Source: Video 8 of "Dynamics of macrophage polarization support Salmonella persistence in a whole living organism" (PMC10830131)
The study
The authors inject Salmonella Typhimurium into the hindbrain ventricle of zebrafish 2 days after fertilization, then use live imaging and RNA sequencing to follow how macrophages and bacteria interact at early and late stages of infection.

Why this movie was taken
It is part of the cell-tracking analysis of macrophage movement at the injection site. Left panel: larva injected with PBS (control). Right panel: larva injected with Salmonella carrying the far-red protein E2Crimson; the caption gives no display colour for the bacteria. Macrophages are red (mCherry under the mfap4 promoter; the caption gives Tg(mfap4:mCherry-F), while the main text describes a mosaic mfap4:Gal4/UAS:nfsB-mCherry line for tracking). Coloured lines are the manually tracked paths of individual macrophages; line colour only tells tracks apart. Spinning-disk confocal maximum projections, one every 2 min for about 2 h; the clock (h:min post-injection, hpi) runs from 01:00 to 02:58. Scale bar 30 µm.

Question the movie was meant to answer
How do individual macrophages move at the injection site during these two hours, and does this differ between PBS-injected and Salmonella-injected larvae?

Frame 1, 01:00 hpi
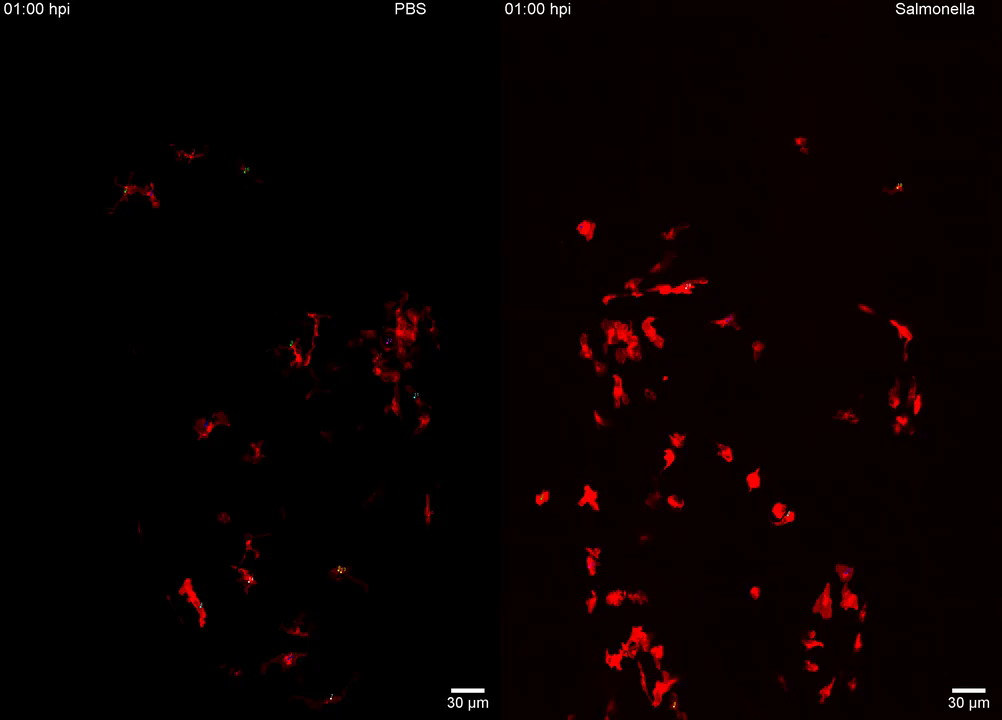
The cells on view are macrophages, marked by mCherry driven from mfap4, in and around the hindbrain ventricle, a fluid-filled brain cavity, in two 2-day-old larvae. At this age, work in zebrafish shows that macrophages come from early embryonic myelopoiesis and patrol tissue by actin-driven crawling. Damage signals from injection can draw them in. In larvae infected in this ventricle with mycobacteria, both brain-resident macrophages and blood monocytes are recruited within 3 h (PMC5610147). Salmonella adds microbial products such as LPS and flagellin. PBS therefore controls for the puncture, and the tracking asks whether bacteria change how far, how fast and how directly each cell travels.

One hour after injection, the two populations already differ. The PBS larva has fewer labelled macrophages, many slender and branched, a shape typical of surveying cells, plus one dense group to one side. The infected larva shows about three times the macrophage area, with cells scattered across the site and grouped along its flanks, many compact or rounded. That fits early recruitment, perhaps with uptake of bacteria, but no bacteria can be identified here. Shape alone cannot show activation: macrophages in uninfected zebrafish embryos also pass through round, amoeboid, star-like and elongated forms within 30 min (PMC8115330), and the infected panel is displayed brighter, which can hide thin branches. Mosaic labelling or differences between larvae could also contribute to the counts. Tracks are only starting points, so motility cannot be judged yet.

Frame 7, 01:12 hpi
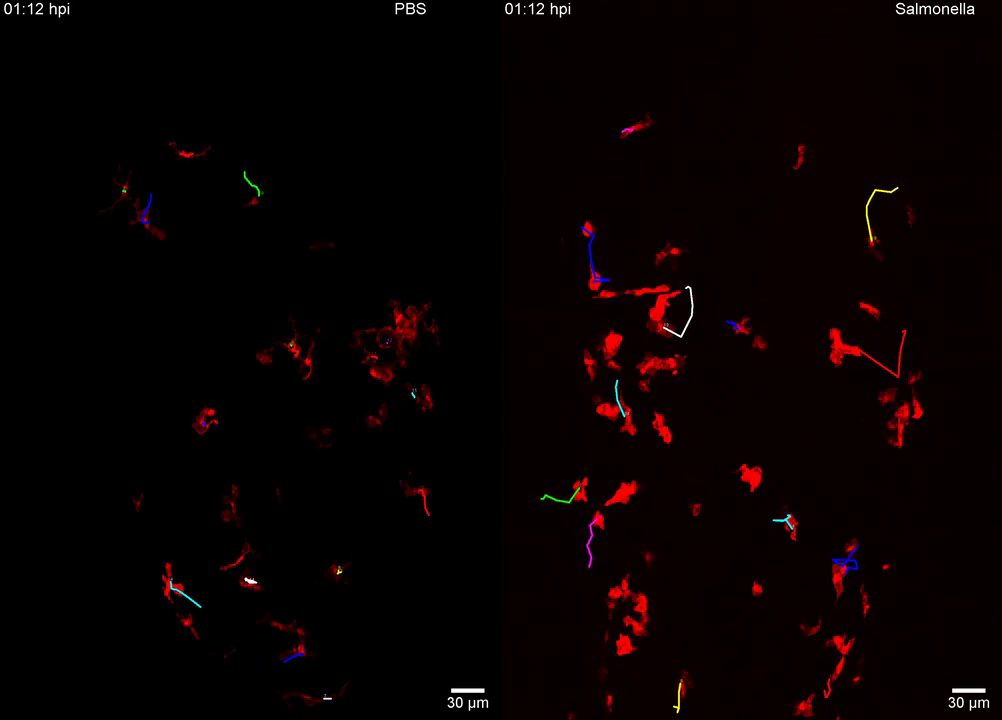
Macrophages in the infected larva are already travelling farther than those in the PBS larva. Several of their paths run roughly 40-90 µm in 12 minutes, about 3-7 µm/min, and one cell leaves the flank and turns sharply inward. Most tracked PBS macrophages extend and retract branches almost in place, and the few that crawl cover up to about 35 µm; the dense group to one side stays put.

The infected population is mixed. Some cells travel persistently, while others double back or circle within about a cell length, and two compact cells near the middle come together. Paths do not converge on one point, so this looks more like heightened motility with local searching than a single chemotactic gradient, though bacteria scattered in the ventricle could supply many short-range cues. The compact cells change shape constantly as they move, probably by actin-driven protrusion and rear contraction, so compactness here does not mean inactivity. A newly visible cell ahead of the main group is consistent with continuing recruitment, or with movement into the imaged depth.

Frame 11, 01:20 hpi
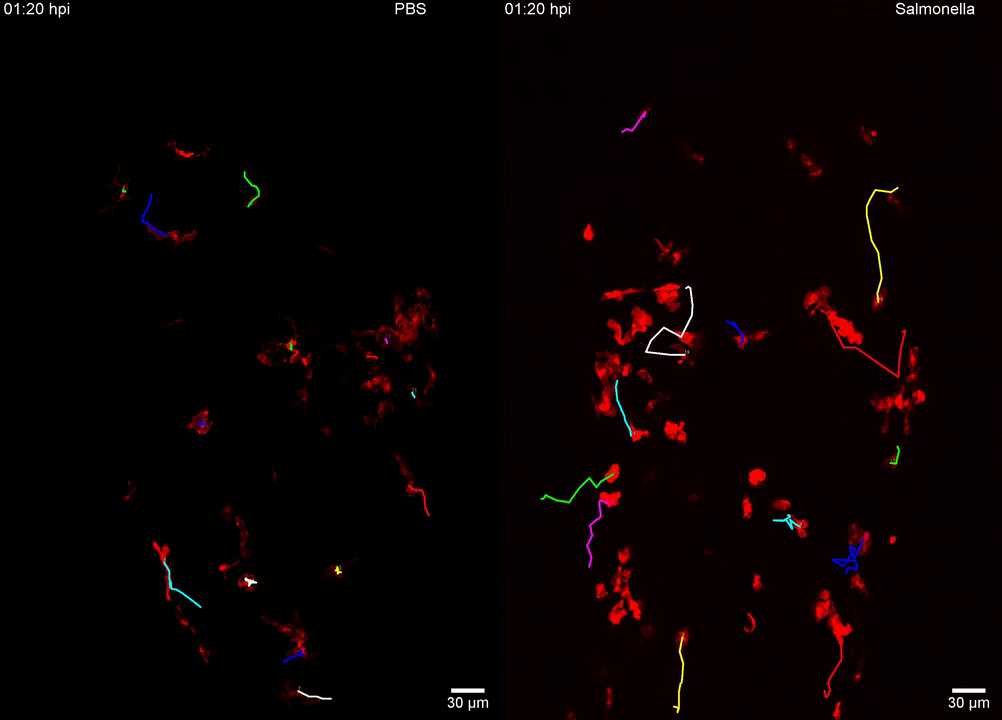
The infected larva's macrophages keep crawling, but in two modes. One group is persistent: the cell coming from the far side runs another 55 µm or so along the flank (about 7 µm/min), and two cells near the opposite end advance about 40-45 µm. The other group searches locally: one cell doubles back sharply, and another loops over the same small area, so high speed need not mean net displacement. Local bacterial or chemokine cues could cause this, but no bacteria are identifiable.

Contacts look brief. The two compact cells that met near the middle separate again, arguing against stable clustering or fusion, while two tracked flank cells come to lie side by side. Such meetings may be shared attraction or chance overlap in the projection.

In the PBS larva, several macrophages also crawl, about 10-30 µm in these 8 minutes, while others only remodel branches in place and the dense group stays put. The contrast is therefore one of degree: motility is already present without bacteria, and infection seems to increase it.

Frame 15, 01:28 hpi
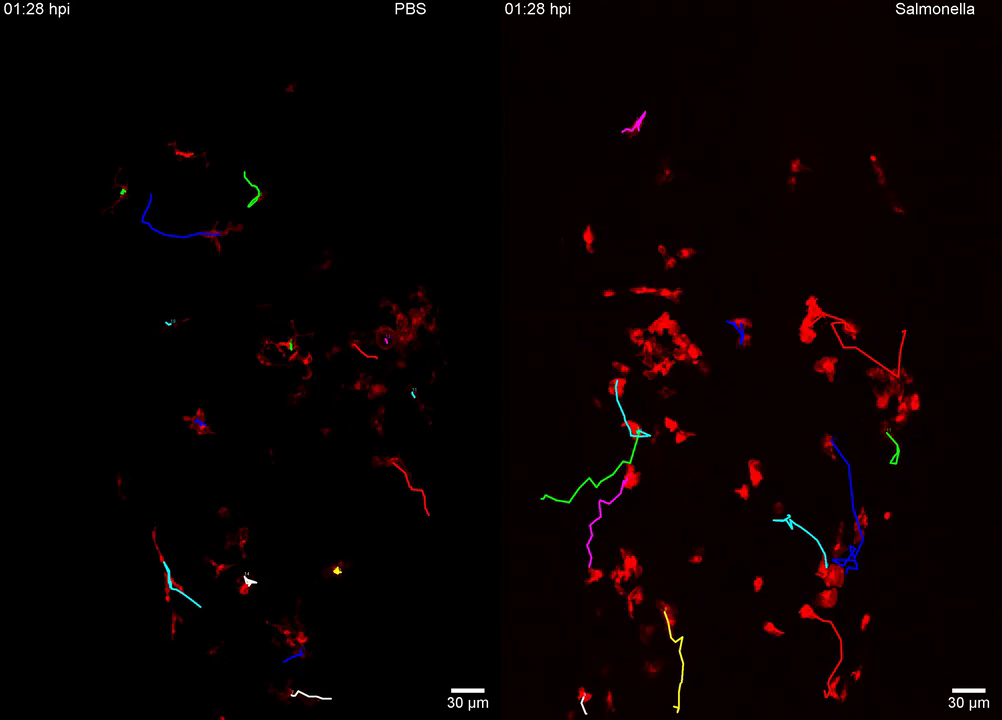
Infected-larva macrophages switch between local search and directed runs, so the two modes described earlier are states rather than fixed cell types. The cell that had been looping near one flank breaks away and travels about 90 µm in 8 minutes (roughly 11 µm/min), the fastest run so far. Meanwhile, a midline cell that had been doubling back crosses about 43 µm toward the area it left. Such switches probably reflect changing actin polarity as local cues appear, fade or are cleared, though intrinsic random switching could do the same.

Several paths now meet other macrophages. The cell running along the far flank reaches a bright group and its track ends, probably because it can no longer be separated from its neighbours. On the opposite flank, dispersed cells draw into a denser cluster. Shared bacterial or chemokine cues could explain this, but projection overlap remains possible.

In the PBS larva, one macrophage crawls about 48 µm, matching many infected cells' pace, while most stay anchored. Infection's difference therefore looks like more cells moving, plus occasional faster runs.

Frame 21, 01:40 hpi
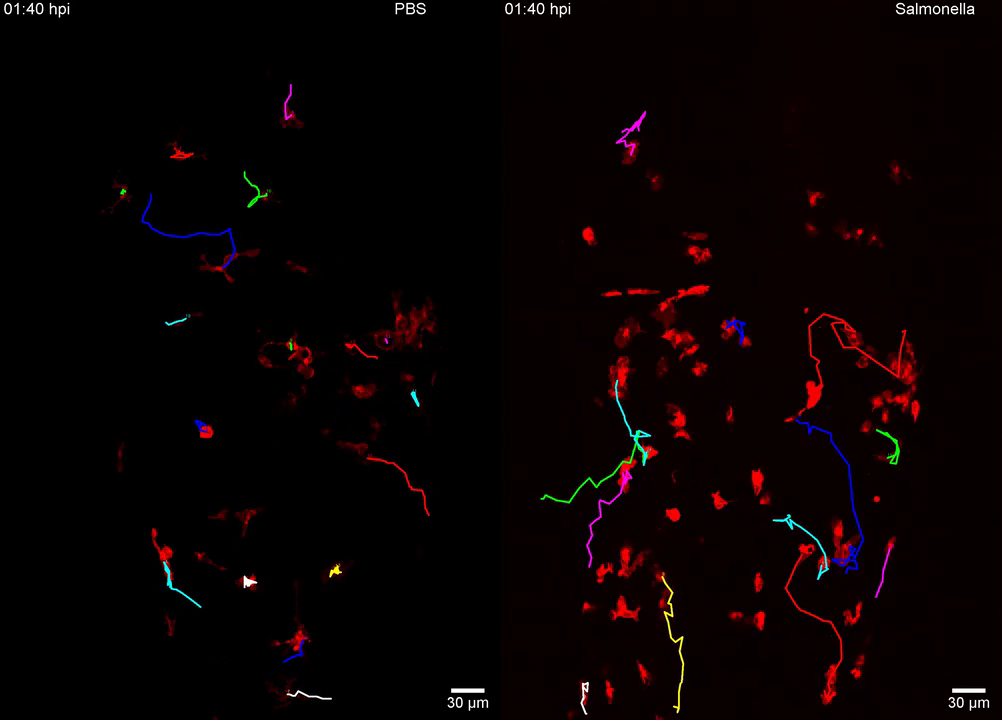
Clustering in the infected larva proves reversible. The flank cluster seen at 01:28 loosens, packs together again and has broken into separate macrophages by 01:40, so the earlier gathering was not lasting aggregation. Short-lived cues, or chance crowding and projection overlap, could explain this.

Directed runs pass to different cells. The fast runner slows to about 35 µm in 12 minutes. A large, bright macrophage on the same side rounds up, travels roughly 75 µm, then stretches a thin process to where that runner's path ends. Two others cover about 50-60 µm, one newly tracked along the flank. Contact with the runner is possible, but exchange of signals or bacteria cannot be judged. Several neighbours still double back in place.

In the PBS larva, a branched crawler turns sharply and covers about 40 µm, a few others move 15-30 µm, and the dense group stays put. One branched cell becomes compact while barely moving, so rounding is neither infection-specific nor a reliable sign of migration.

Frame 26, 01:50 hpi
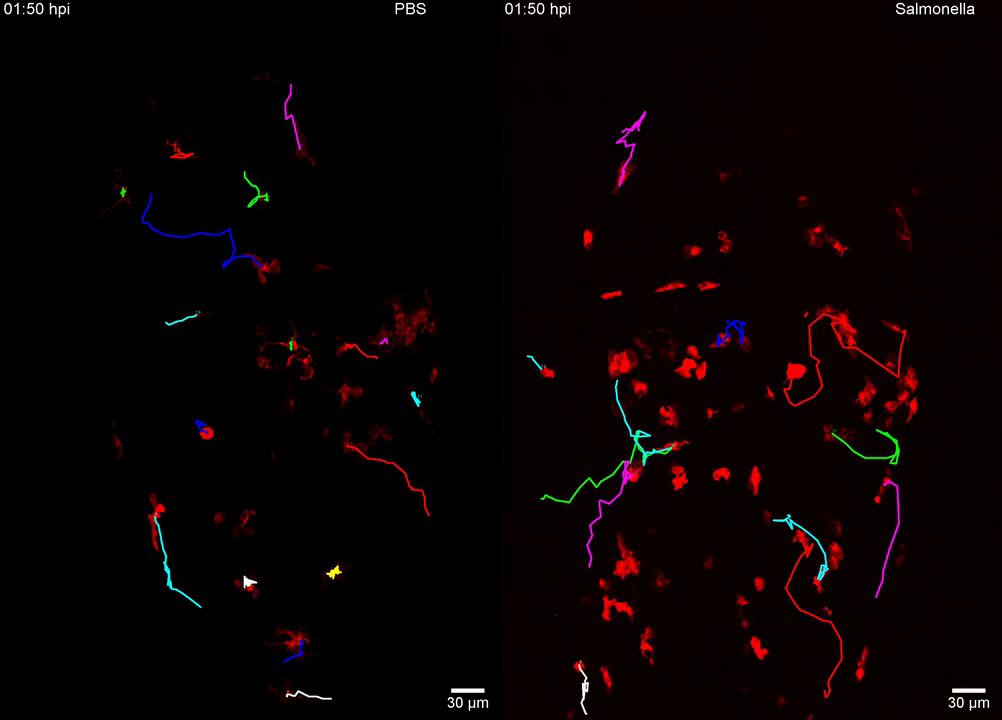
Macrophages in the infected larva are shifting from the flanks toward the midline. One that had been doubling back on a flank breaks away inward, covering about 55 µm in 10 minutes, while a cell on the opposite flank moves in by about 30 µm. Since the start, the share of macrophage area lying in the central strip between the flanks has grown from about a fifth to about a third, while the total area has hardly changed. The main process is therefore redistribution of cells already present, with modest recruitment at most; one cell does enter at the edge of the view and head inward. Attraction to bacteria or chemokines in the ventricle is plausible, but another cell runs about 65 µm along the flank, so any bias is partial.

The large, bright macrophage moves into the area its process had reached, then U-turns and rounds up. The fast runner is no longer tracked after this encounter. Overlap, uptake or departure could explain its loss, and the apparent process may have included the runner itself.

PBS macrophages also crawl: three move about 30-40 µm, one reversing direction and one advancing where its elongated front already pointed. The dense group remains in place.

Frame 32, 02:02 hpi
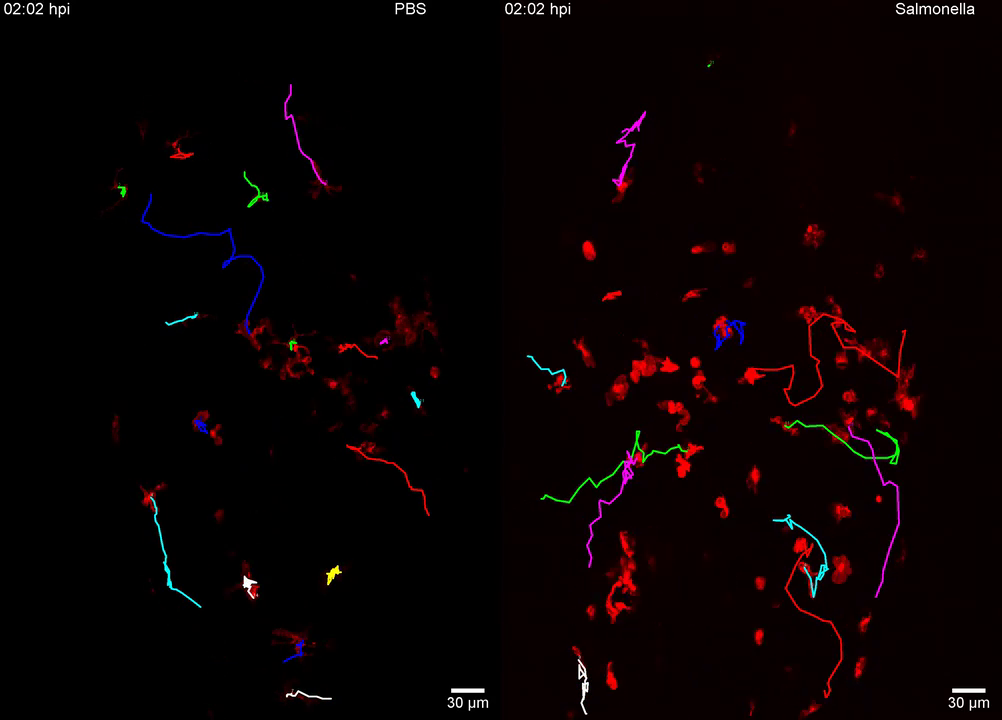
Inward movement continues in the infected larva, chiefly from one flank. After its U-turn, the large, bright macrophage pushes about 40 µm toward the midline, stretching as it goes. Two neighbours cover about 40 and 60 µm; the second, which had been running along the flank, now bends inward. Bacteria or chemokines in the ventricle could bias these cells, but another tracked cell farther down the same flank still doubles back and the circling cell stays local, so not all respond alike.

On the opposite side, compact macrophages draw into a loose chain, and others farther along the flank join into a column that persists for several minutes. Two tracked cells crowd together and one track ends, probably because their identities can no longer be separated. A newly tracked cell appears well outside the main group.

One PBS macrophage matches this pace, crawling about 65 µm to reach branched cells near the middle, and another covers about 40 µm. A third, which had been crawling inward past the dense group, stops at about 01:56 and turns back the way it came. A compact one spreads out again almost in place, so rounding is reversible without bacteria.

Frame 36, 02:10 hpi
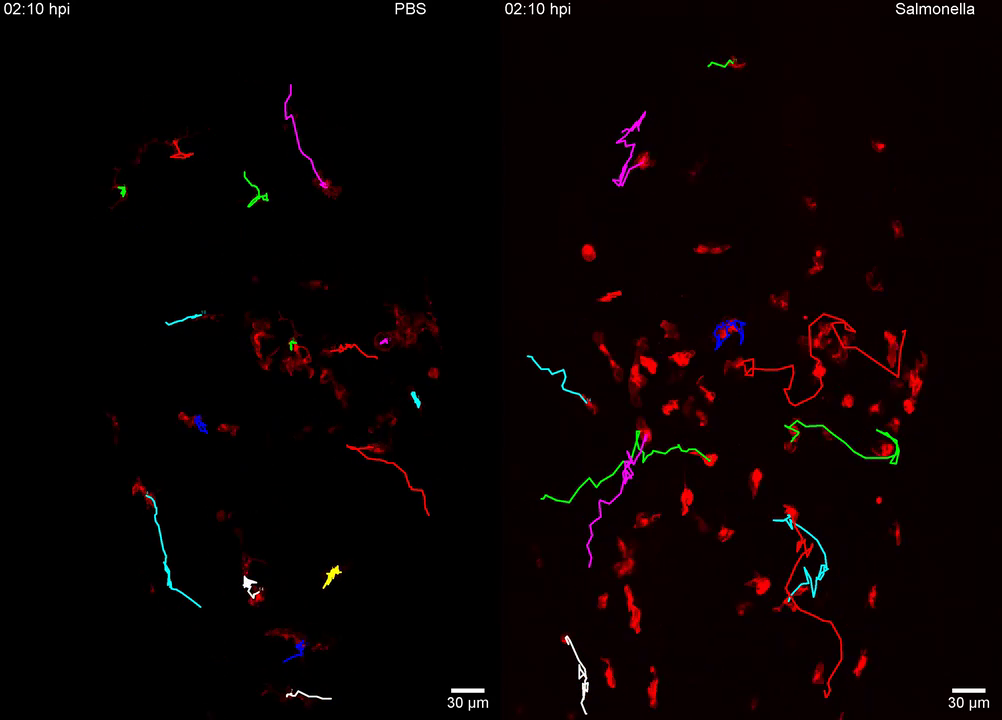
The infected larva's macrophages shift from long runs to turning, separating and repositioning. The large, bright macrophage stalls near the midline, making a tight loop and becoming thinner, while another inward runner on that side turns back. From the opposite flank, two tracked cells still advance inward by about 20-30 µm. An attractant field that is patchy or changing could explain this mixture, as could spontaneous repolarization.

Contacts again prove temporary. The loose chain packs together, then splits into separate, elongated cells, and the flank column loosens too. One macrophage leaves a tracked neighbour, moving about 30 µm and drawing out a thin tail that then shortens. This is probably a trailing process still attached to the substrate or neighbour until actomyosin contraction retracts it; cargo transfer cannot be judged.

PBS macrophages are quieter, mostly reshaping within a few micrometres. The recent fast crawler's track ends among branched cells, probably because its identity is lost, so its later movement is unknown.

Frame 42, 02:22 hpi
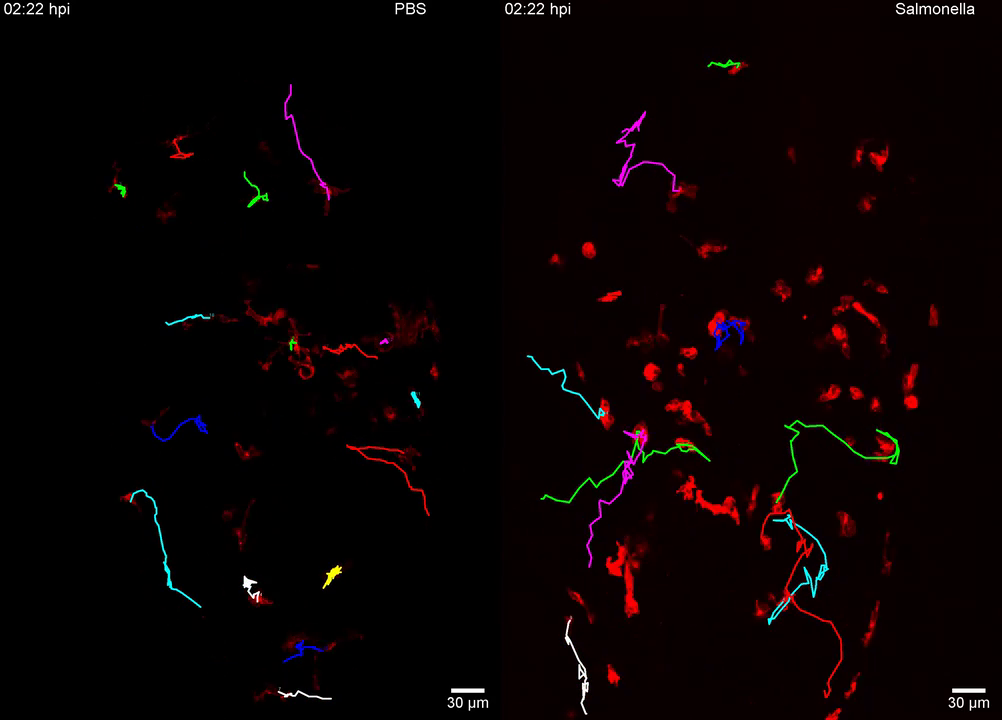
Macrophages in the infected larva now gather near the midline. Separate cells between the flanks stretch, draw together and form an irregular chain by 02:22. The inward runner that had turned back by 02:10 now heads this way, covering about 60 µm in 12 minutes to stop beside the chain. Shared bacterial or chemokine cues could steer them, but an inward cell from the opposite flank doubles back about 25 µm, so the pull is not uniform. The loosened flank column also packs together again, showing that these gatherings can recur; contact or fusion cannot be told from overlap. The large, bright macrophage lingers by its loop, becoming fainter, then creeps about 20-25 µm to the circling cell, where its track ends. A bright mass beside the circling cell could include both, but its fate is unknown.

The PBS lull at 02:10 was brief. One cell that had been shuffling in place runs about 50 µm. Another, which had already turned around at about 02:00, keeps crawling back and has now retraced about 50 µm. Switching from local search to directed crawling and reversing therefore need no bacteria, and probably reflect intrinsic repolarization or residual injury cues.

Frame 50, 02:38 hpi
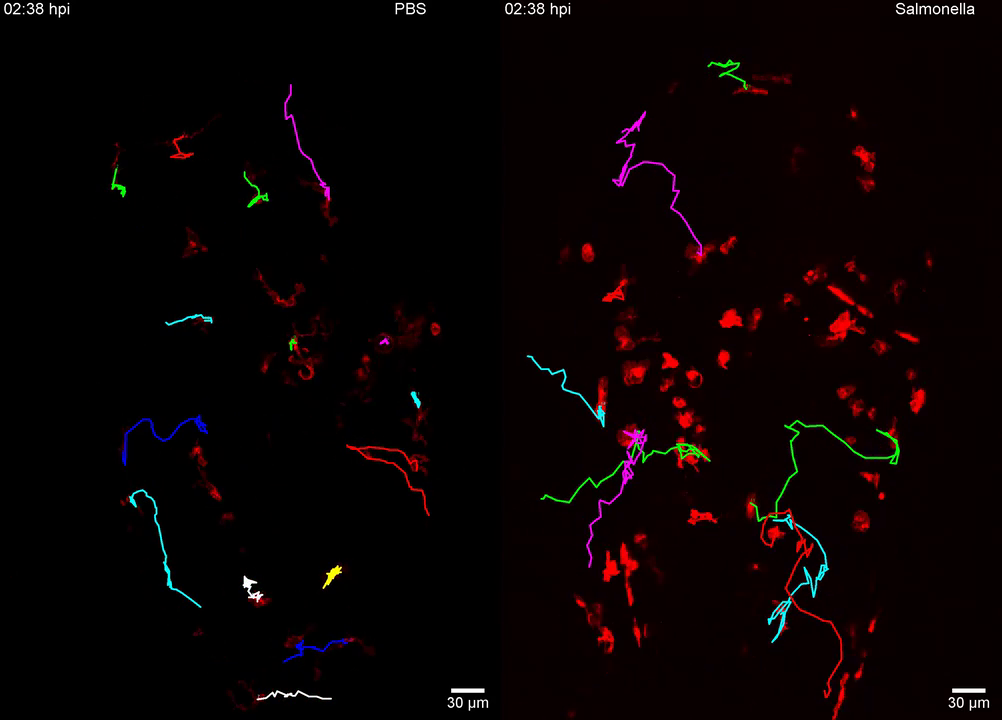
Macrophages in the infected larva take apart the midline chain and regroup nearby. Within minutes the chain splits into compact pieces. Most appear to shift toward the tracked cell that had come in from the opposite flank and kept doubling back, packing around it by 02:38 and leaving one branched cell behind. The runner that had stopped beside the chain turns and shuffles another 40 µm or so. The gathering point has therefore moved, which fits short-lived local cues, perhaps from bacteria or other macrophages, better than a fixed target. The flank column again splits into slender cells.

Directed travel continues elsewhere: a macrophage from the far end runs about 60 µm inward. Several compact cells near the cluster now have dark centres; these could be vacuoles, phagosomes or nuclei excluding the marker.

In the PBS larva, the cell that had begun running stretches out, turns and travels about 40 µm in 4 minutes, roughly 10 µm/min, although it is faint at the end of the run. That is close to the fastest infected-larva run, so top speed does not require bacteria. A few others move 20-25 µm. The dense group has been thinning since about 02:00 and now has less than half its bright area at 01:00. Other PBS macrophages do not fade, so bleaching alone does not explain it; dispersal or a shift in depth could.

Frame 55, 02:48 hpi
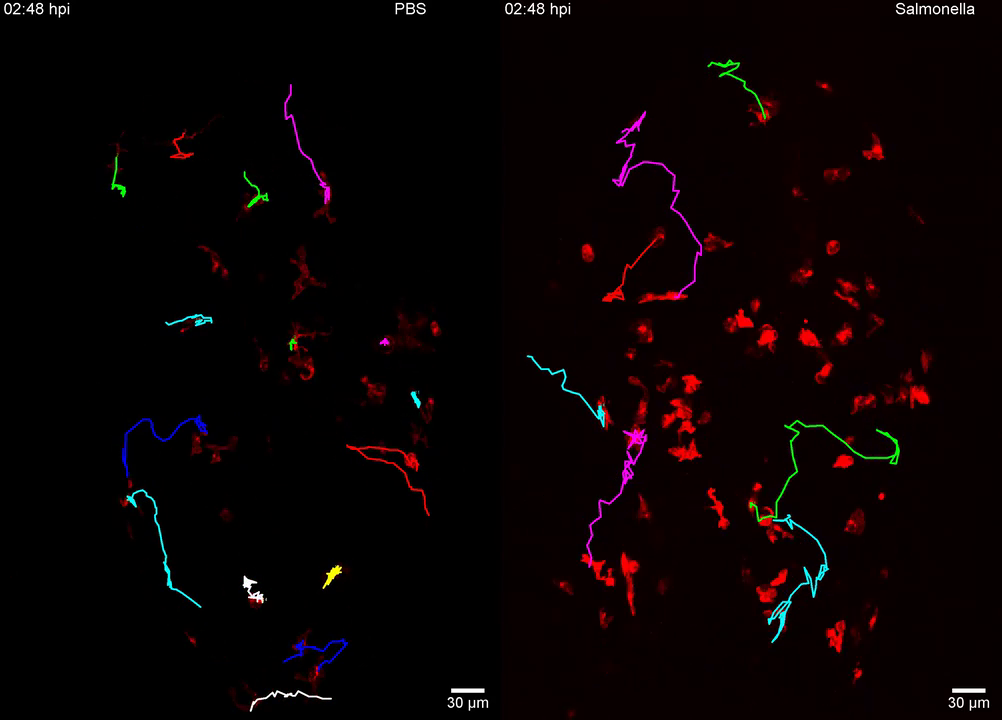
Infected-larva macrophages keep gathering and reorganizing near the midline without forming a fixed aggregate. The packed cluster stretches into a column, then condenses again by 02:48. The tracked cell inside it loses its track early, probably because it can no longer be separated from its neighbours. A nearby branched macrophage curls around a dark space at 02:44-02:46, then opens into an elongated shape. This could be a phagocytic cup or simply bending during a turn; no bacterial signal identifies a target.

Traffic also runs both ways. The inward runner from the far end covers about 45 µm more but curves toward the flank, stretched thin, while a flank cell leaves that area inward, covering at least 50 µm. Another advances about 30 µm inward. Opposing paths this close together fit patchy cues or spontaneous repolarization better than one shared gradient.

Most PBS macrophages reshape locally or move 10-15 µm, though one makes a U-turn and crawls back about 35 µm. The dense group is still recognizable, so it has not fully dispersed.

